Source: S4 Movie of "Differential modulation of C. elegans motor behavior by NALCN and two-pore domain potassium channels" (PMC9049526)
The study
The authors use genetics and behavioral assays in the nematode C. elegans to ask how K2P channels, which let potassium leak out of cells, and the NALCN channel, which lets sodium and other cations in, contribute to body posture and locomotion. One K2P gene studied is twk-40.

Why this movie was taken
It is an example of the head-touch assay in a twk-40 loss-of-function mutant (the reference allele is mac425, a 5 bp deletion). A companion movie shows the wild type (N2). In the assay, young adults on an agar plate with a thin bacterial lawn are gently touched on the head to trigger backward locomotion, and body bends are counted until the animal stops or resumes forward movement. The dark object at top left in the first frame is presumably the touching tool. Single panel, no fluorescent marker, clock or scale bar; 333 frames, frame interval not stated.

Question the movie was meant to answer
How does a worm lacking twk-40 function move, and with what body shape, after a touch to the head?

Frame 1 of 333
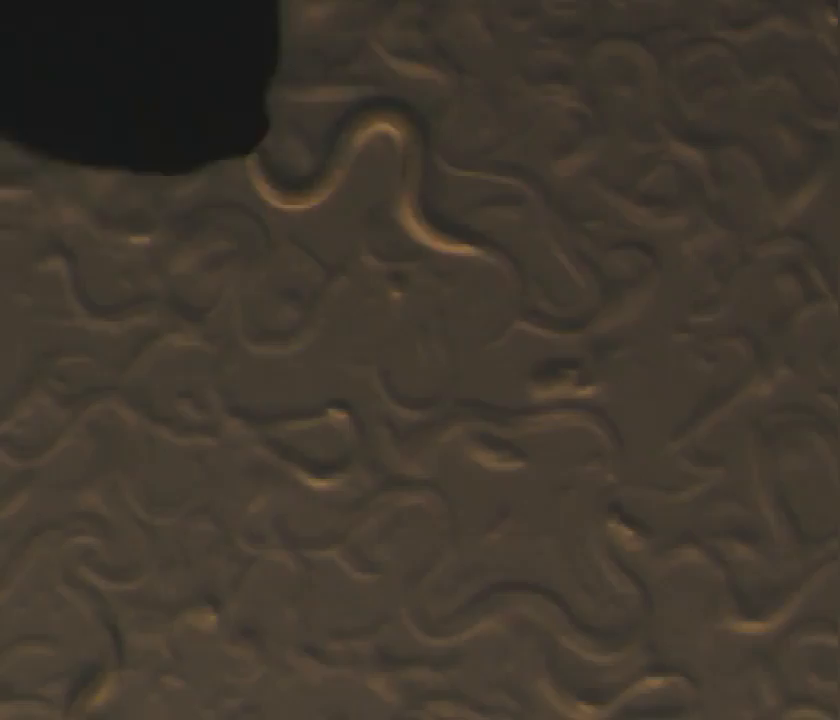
An adult *C. elegans* lies on its side on the agar, so its bends are dorsoventral. Cholinergic motor neurons contract body-wall muscle on one side while GABAergic neurons relax the other, and propagating these bends along the body drives crawling. In other work, gentle anterior touch excites the ALM and AVM receptor neurons, which recruit backward-command interneurons such as AVA and AVD and, through them, A-type motor neurons. FLP and ASH contribute if the nose is touched. TWK-40 is a K2P channel whose potassium leak should hold neurons near rest, opposing the depolarizing NALCN leak. Losing it would be expected to make the neurons that use it, reportedly including AVA, more excitable. The touch therefore tests whether the mutant backs up with deeper bends or for longer.

The worm is at or just before stimulation: one end meets the edge of the dark tool, and the assay implies that this is the head. Its body already holds about one and a half steep waves, with a hairpin-like middle bend, which fits exaggerated bending but needs the wild-type movie for comparison. The winding grooves in the lawn record earlier crawling, many with similarly deep curves, although their makers are unknown. One frame cannot show direction of movement or whether reversal has begun.

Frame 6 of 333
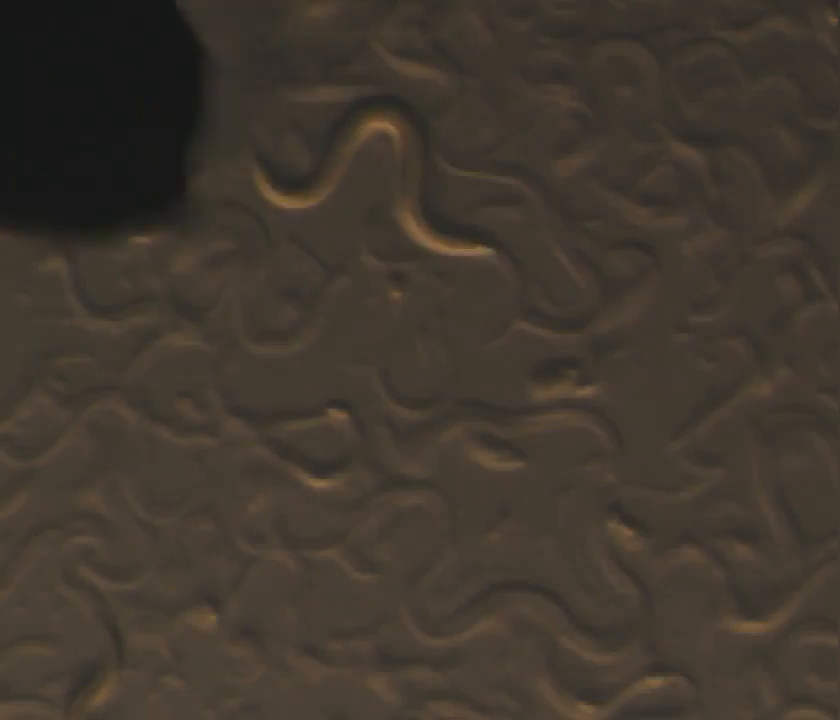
The mutant appears to be starting its reversal. The end that met the tool draws back slightly, while the opposite end advances by a similar small amount into the groove ahead of it, probably the track the worm made crawling in. This supports the earlier reading that the touched end is the head. The steep bends barely move relative to the agar, so the worm slides backward through nearly fixed curves, and the bends therefore begin to pass toward the head relative to the body. Underneath, touch input has probably recruited the AVA-driven A-type motor neurons.

The tail's advance begins while the tool still adjoins the head and continues as the tool pulls away, so the movement is not merely a recoil on release. Displacement is far less than one body bend, and bend depth is essentially unchanged. The steep posture therefore preceded the reversal; how long the mutant sustains backing is still unknown.

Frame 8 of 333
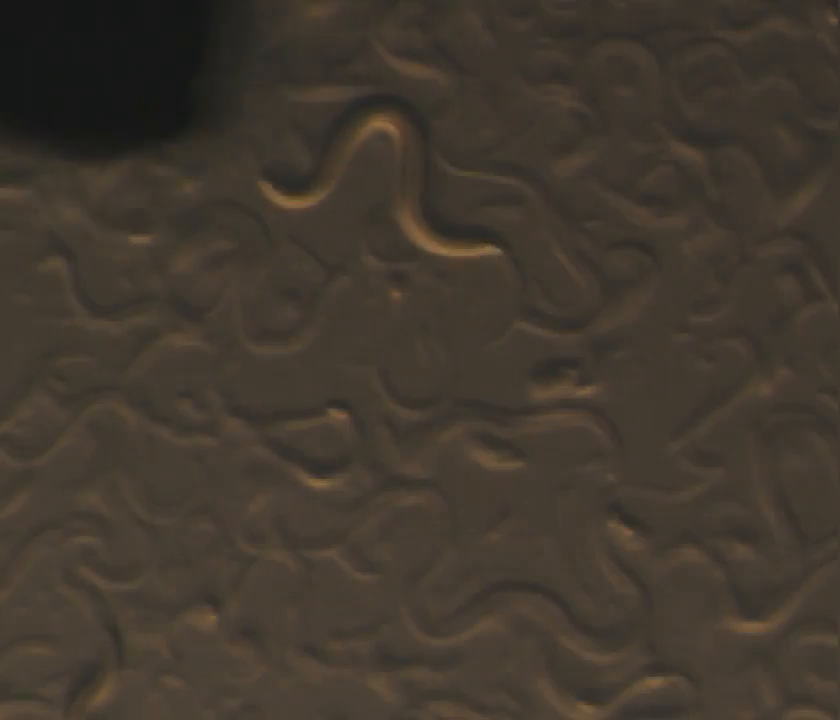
The mutant keeps backing up as the tool moves clear of its head, so its own muscle is now driving the movement. The head slips back around its curve while the tail tip advances by only a few percent of body length, and the steep middle bend stays almost fixed on the agar. The body is therefore sliding through its existing curves with little sideways slip.

In other work, the MEC-4 current in touch neurons is brief, appearing at touch onset and release, so a sustained reversal depends on activity persisting downstream. AVA and the A-type motor neurons, which can oscillate on their own, are likely sources. Losing the TWK-40 potassium leak could prolong that activity by leaving AVA more depolarized, but a wild-type worm would also still be reversing this soon after touch. No full body bend has been completed and the bends have not deepened, so neither reversal length nor a touch-induced change in posture can be judged yet.

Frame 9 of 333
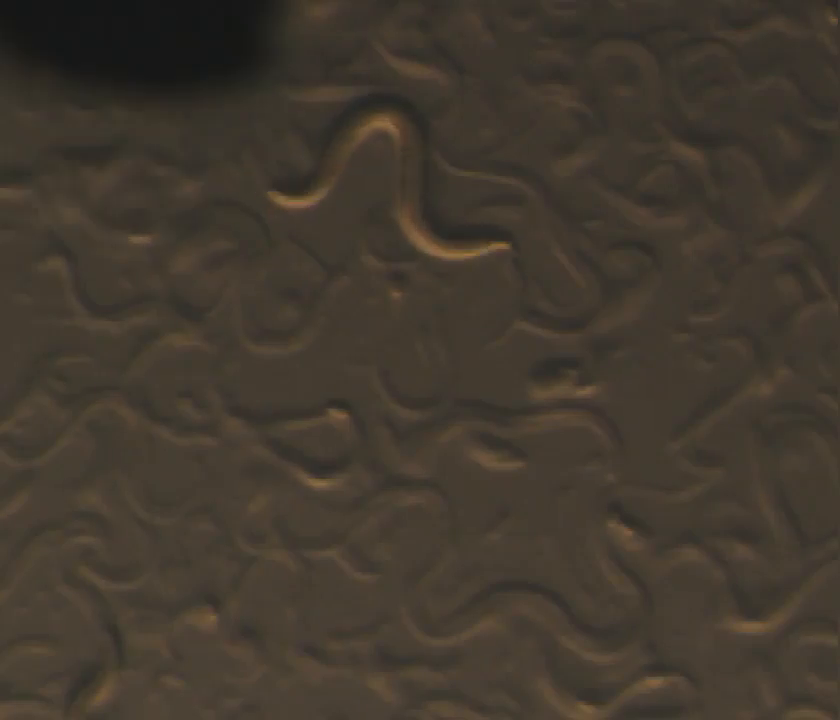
The mutant continues its reversal without the tool against it, and its tail is now beginning to steer a new path. The head slips farther around the front bend and the tail advances by about 3% of body length, while the steep middle bend stays almost fixed on the agar. The tail tip also turns slightly toward the inside of the rear bend, extending that curve instead of following the groove that appears to lead away on the other side. That weakens my earlier suggestion that the worm is retracing its incoming track.

In other work, backward bends start near the tail and travel headward, with posterior A-type motor neurons such as DA9 and VA12 acting as local oscillators under AVA control. The tail turn fits muscle on the inner side contracting under that drive, but it is too small to establish a new wave. Less than one body bend has been completed, and the existing bends have not clearly deepened.

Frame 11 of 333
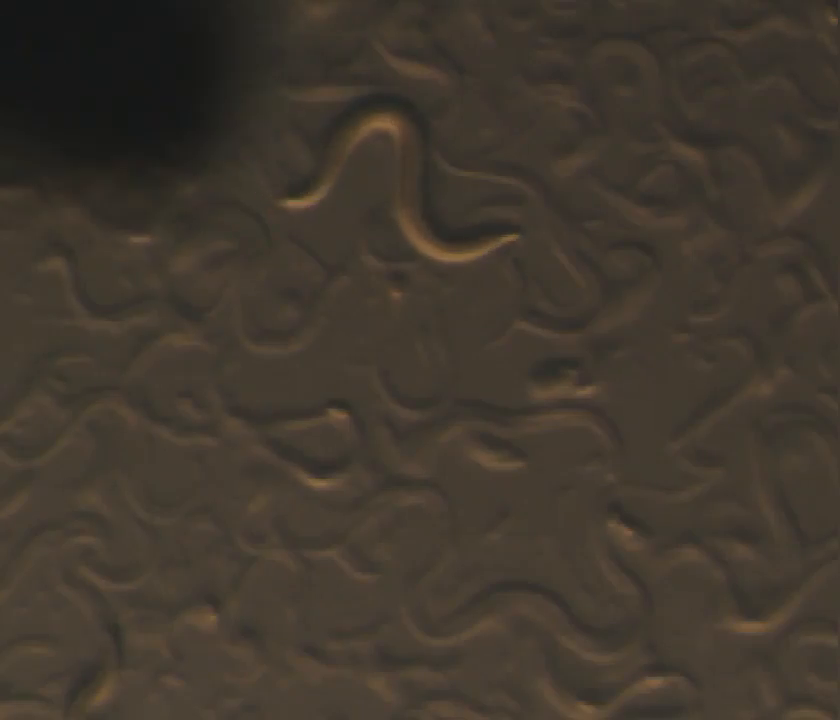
The reversal continues, with a bend growing at the tail as another runs off the head. The tail tip advances about another 3% of body length and turns further toward the inside of the rear bend, so the bend now takes in more of the posterior body. The head meanwhile slips back through the shallow curve behind it, leaving less of that curve occupied. The steep middle bend stays fixed on the agar, so relative to the body the whole pattern is shifting headward. This strengthens the earlier suggestion of tail steering: posterior A-type motor neurons are probably contracting muscle on the inner side while GABAergic D-type neurons relax the outer side.

The tool swings back near the head without clear contact, and backing had already resumed without it, so a second touch is not needed to explain this step. The brief standstill in between looks like a repeated frame, since the tool froze too, rather than a motor pause.

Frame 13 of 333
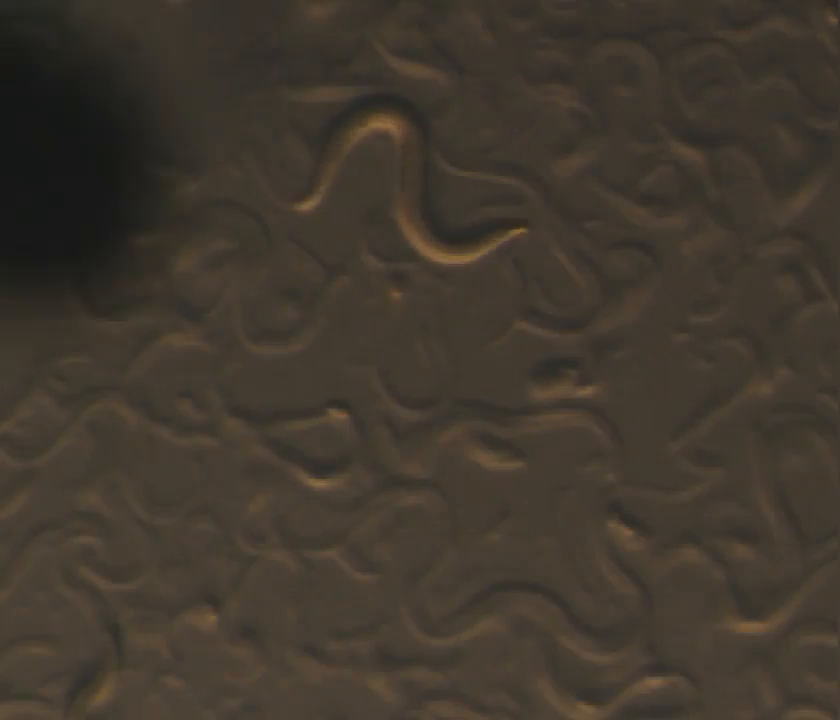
The mutant keeps reversing at a steady pace, and the old bend at its head has almost run off the front. The tail advances another 3% or so of body length, about the same as in the last interval, while the head withdraws by a similar amount along its curve. The steep middle bend again stays put on the agar, and the tail turns slightly farther inward, so the rear bend continues to grow. The tool remains clear of the worm, so the backward circuit is still sustaining the movement.

The head straightens as it is drawn back and makes no obvious side-to-side sweep. In other work, RIM neurons release tyramine during touch-evoked reversals, which inhibits neck muscle and suppresses head movements through the chloride channel LGC-55. That may be acting here, but so short a step cannot show it. A full backward body bend is still not complete, so persistence due to TWK-40 loss remains untested.

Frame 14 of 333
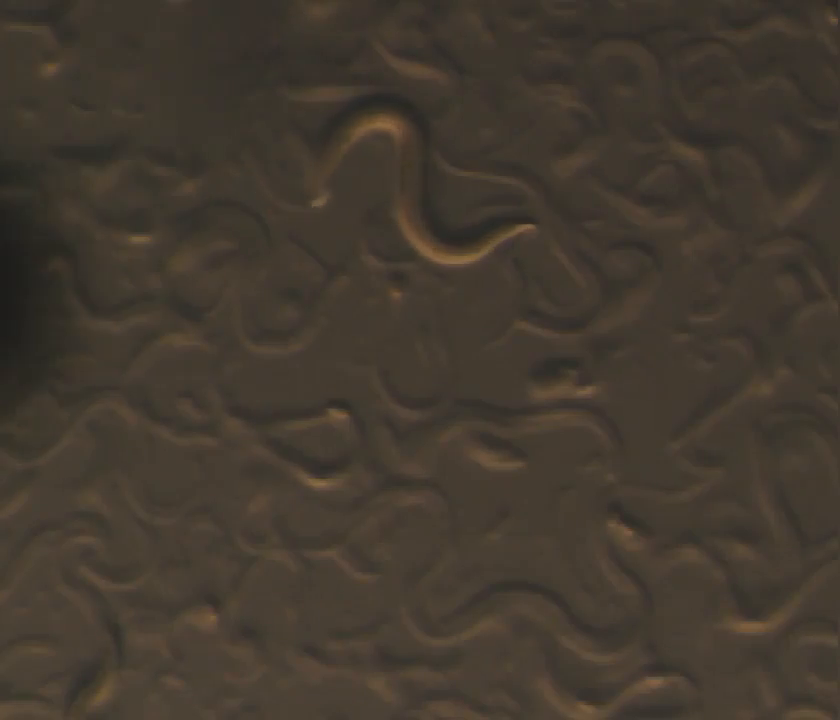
The mutant is still backing up, and its head has now left almost all of the original front bend. That curve remains only as an empty groove in the lawn ahead of the nose. The head withdraws by about 5% of body length and the tail advances by about 2–3%. The mismatch probably reflects a small swing of the head toward the inside of the middle bend as well as sliding, so a real change in speed is not established. The middle bend keeps its place and steepness.

The tail tip now runs flatter, instead of turning farther inward as in the last notes. This could be the posterior A-type motor neurons switching from one side's muscle to the other, which would begin the next backward wave, but it is close to the limit of what one step can show.

The tool is now well away from the worm, so backing continues without touch. The bends have not clearly deepened.

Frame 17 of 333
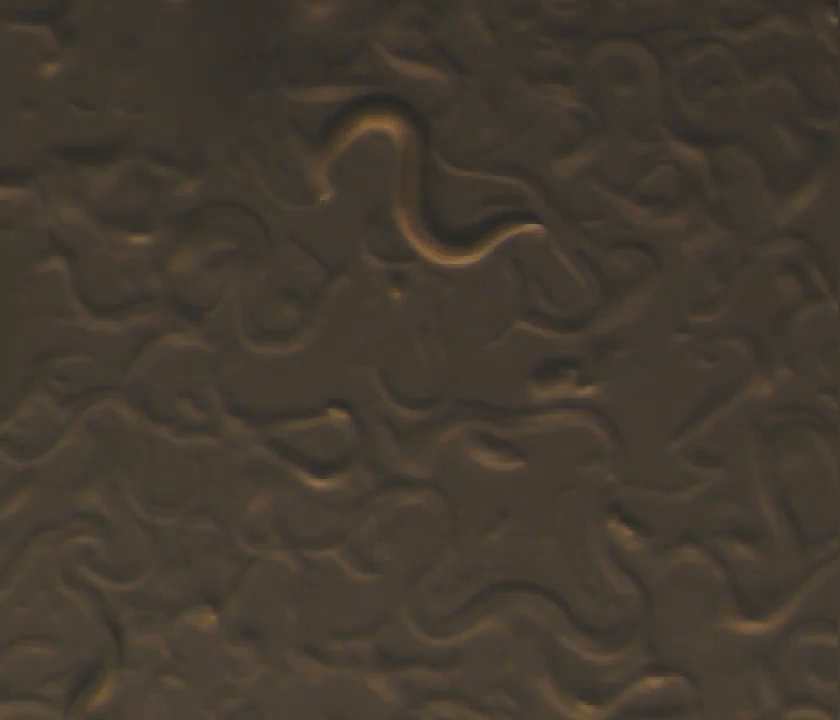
The mutant is still reversing, now with the tool out of view, and its tail is probably starting the next backward bend. The tail advances by roughly 2% of body length and its tip levels off further, curving slightly opposite to the rear bend. This strengthens the suggestion in the last note that posterior A-type motor neurons are switching drive to muscle on the other side, while D-type neurons relax the side that was contracted. The tip is also reaching an older groove, though, so the lawn could be deflecting it passively. The new bend must grow and travel headward to settle this.

The head slips back by a similar 2% or so and turns slightly inward, too little to call a head sweep. The two steep body bends keep their place and depth. All this movement falls in a single step between repeated images, so the apparent halts are not motor pauses, and speed cannot be judged from so few frames.

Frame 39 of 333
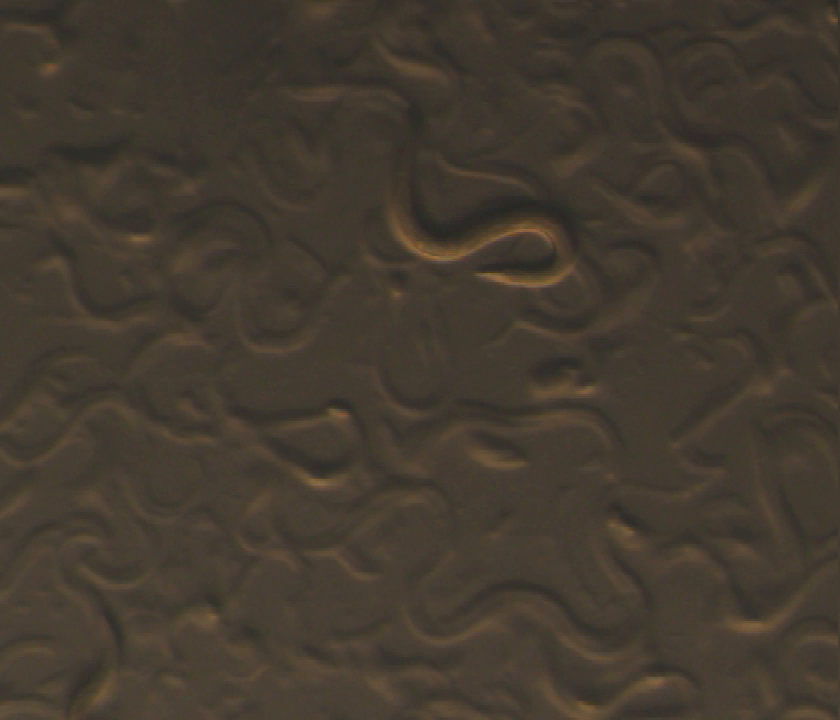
The mutant is still reversing and has built a new, very deep bend at its tail, settling the question left by the last note. The tail tip first meets the old groove, then turns away from it and keeps curling until it points back toward the rest of the body, so passive steering by the groove cannot explain the whole turn. Posterior A-type motor neurons have probably switched drive to the opposite muscle, with D-type neurons relaxing the other side. As more body feeds in, the bend comes to occupy tissue farther forward, the headward shift expected of a backward wave.

Head and tail each move by roughly a third of body length at a fairly steady pace, and the head has left the steep middle bend as an empty groove.

The new hairpin is at least as tight as the earlier bends, so exaggerated bending is also generated during backing. Stronger AVA or motor-neuron output without TWK-40 could cause this, but the wild-type comparison and the total bend count are still needed.

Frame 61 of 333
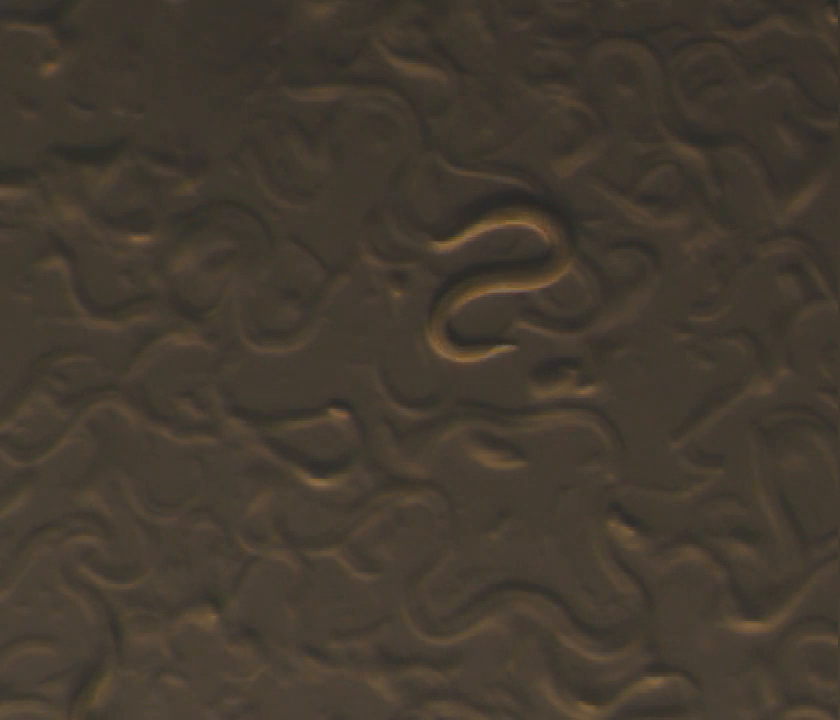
The mutant is still reversing and has completed another switch of sides at its tail, so the backward rhythm is now clearly alternating. The tail leaves the hairpin, turns the opposite way and hooks round into a second deep bend as posterior A-type motor neurons probably shift their drive across and D-type neurons relax the other side. The hairpin stays almost fixed on the agar while the body slides through it, passing from roughly the posterior quarter to the anterior third. This confirms the headward wave suggested earlier. Head and tail each advance by about 40% of body length, without an obvious pause or head sweep.

Two successive tail bends of opposite sign are both deep, so the exaggeration is not confined to one side. This fits stronger motor output without TWK-40, with left–right alternation in drive apparently intact (dorsal–ventral in the worm), but muscle or AVA effects cannot be separated here. The reversal has not ended, and its bend count still needs the wild-type comparison.

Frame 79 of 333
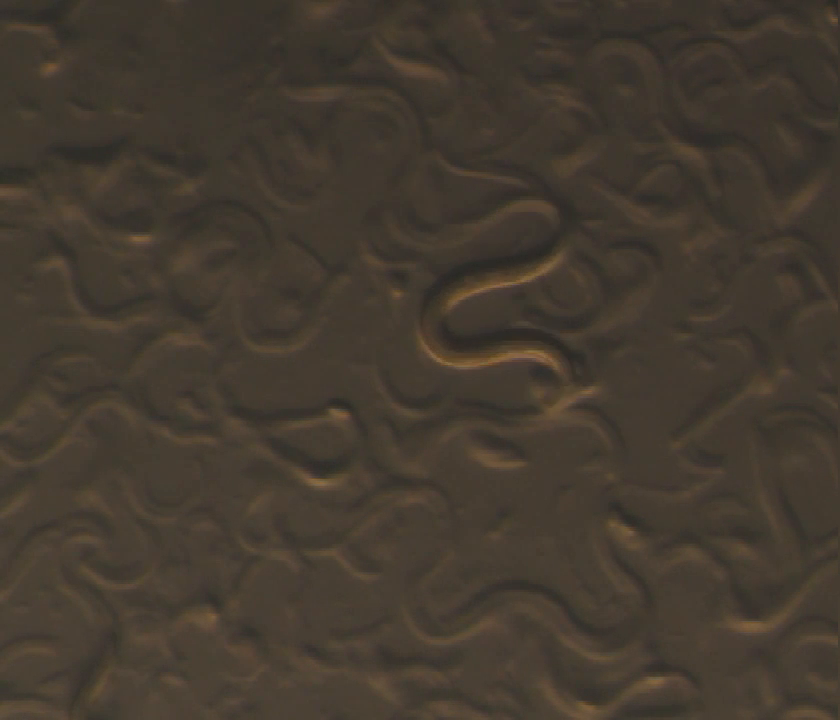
The mutant is still reversing, and the first bend it made while backing has now passed through almost its whole body. The hairpin that formed at the tail lies at the head end, which is sliding out of it and leaving a mostly empty groove, while the second deep bend has moved from the rear to mid-body. Both keep roughly the same place on the agar, so the wave is still gripping well.

The tail has switched sides again: its tip angles away from the second bend and then turns sharply, starting a third bend. Alternating drive from A-type motor neurons to opposite muscles probably continues, but the tail also runs into a disturbed patch of lawn that may be deflecting it, and this bend is not yet as deep as the others.

A wave crossing nearly the full body long after touch points to sustained backward drive, as AVA left more depolarized without TWK-40 could supply, though wild-type worms also make multi-bend reversals.

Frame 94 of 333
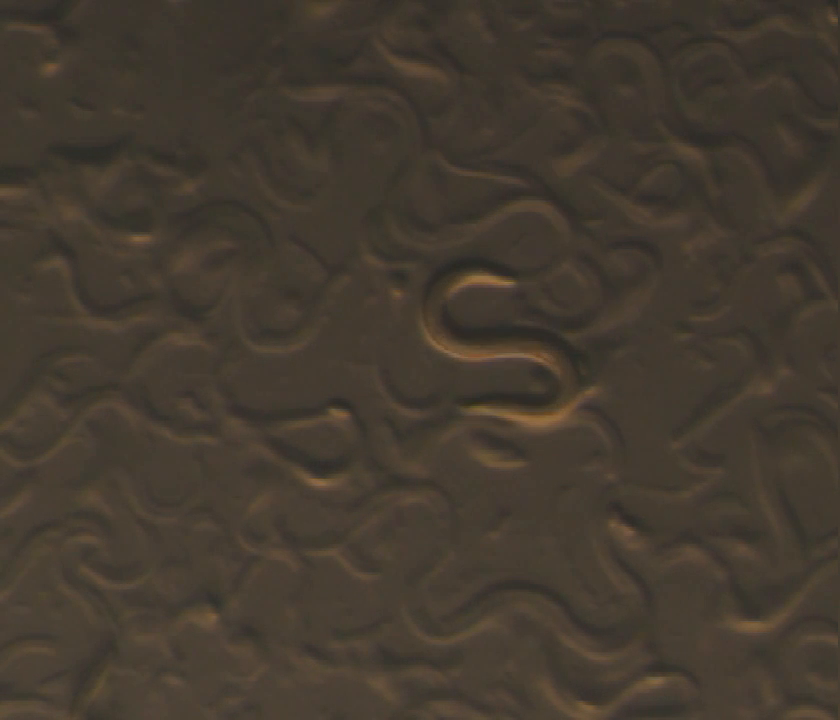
The mutant is still reversing, and its third backward bend is now as deep as the earlier ones. The tail curls around until it lies nearly parallel to the midbody, and then advances by roughly a fifth of body length in total. As more body feeds in, the bend spreads forward into the posterior third. This weakens the last note's suggestion that the disturbed lawn alone deflected the tail, and fits A-type motor neurons switching drive to the opposite muscle.

The second bend has meanwhile shifted from midbody to roughly the anterior quarter. As the head backs into it, the neck bows slightly outward and the tip of the head turns toward the inside, leaving its old path by only about 2–3% of body length. That is less than a body width, so it is probably the headward wave reaching neck muscle as the bend tightens there, and too little to read as a turn or a head sweep.

Three successive deep bends of alternating sign show that exaggerated bending persists. Sustained extra excitation without TWK-40 could cause it, but the wild-type comparison is still needed.

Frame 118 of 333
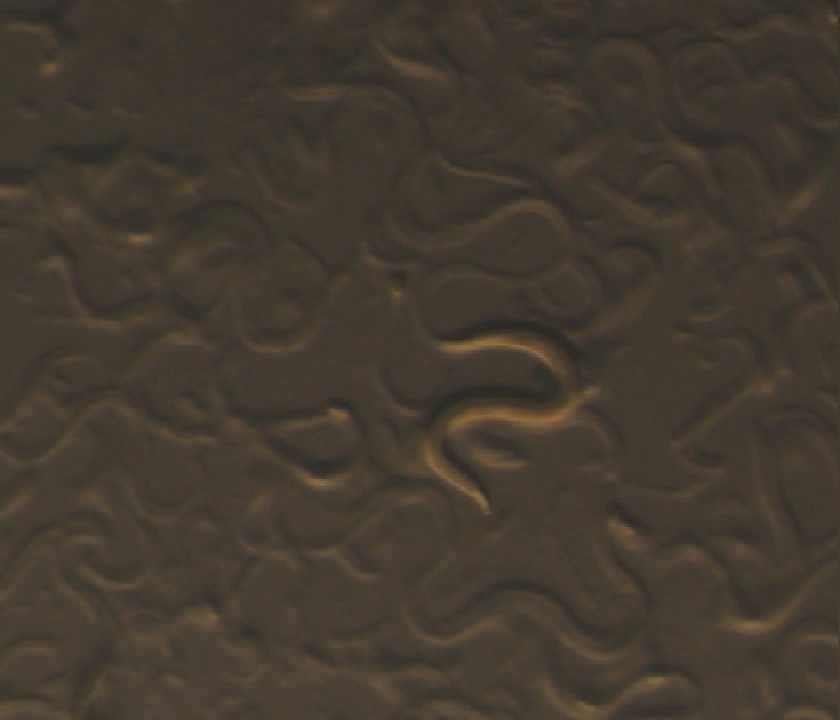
The mutant is still reversing, and its tail has switched sides again to make a fourth backward bend. The tail leaves the third bend, turns sharply the opposite way and advances by about a third of body length. The third bend stays almost fixed on the agar while shifting from the posterior third to roughly the anterior third of the body. Alternating A-type motor neuron drive, with D-type inhibition of the opposite muscle, probably continues.

The fourth bend is steep but folds the tail back less completely than the third, and the tip now runs straighter, perhaps beginning the next switch. The exaggeration may therefore vary between cycles.

The head slides back around the second bend, leaving it as an empty groove, so the slight inward turn of the head in the last interval did not lead to a change of direction. Backing is still sustained long after touch, as excess AVA excitation without TWK-40 would predict, but wild-type reversal length remains the necessary comparison.

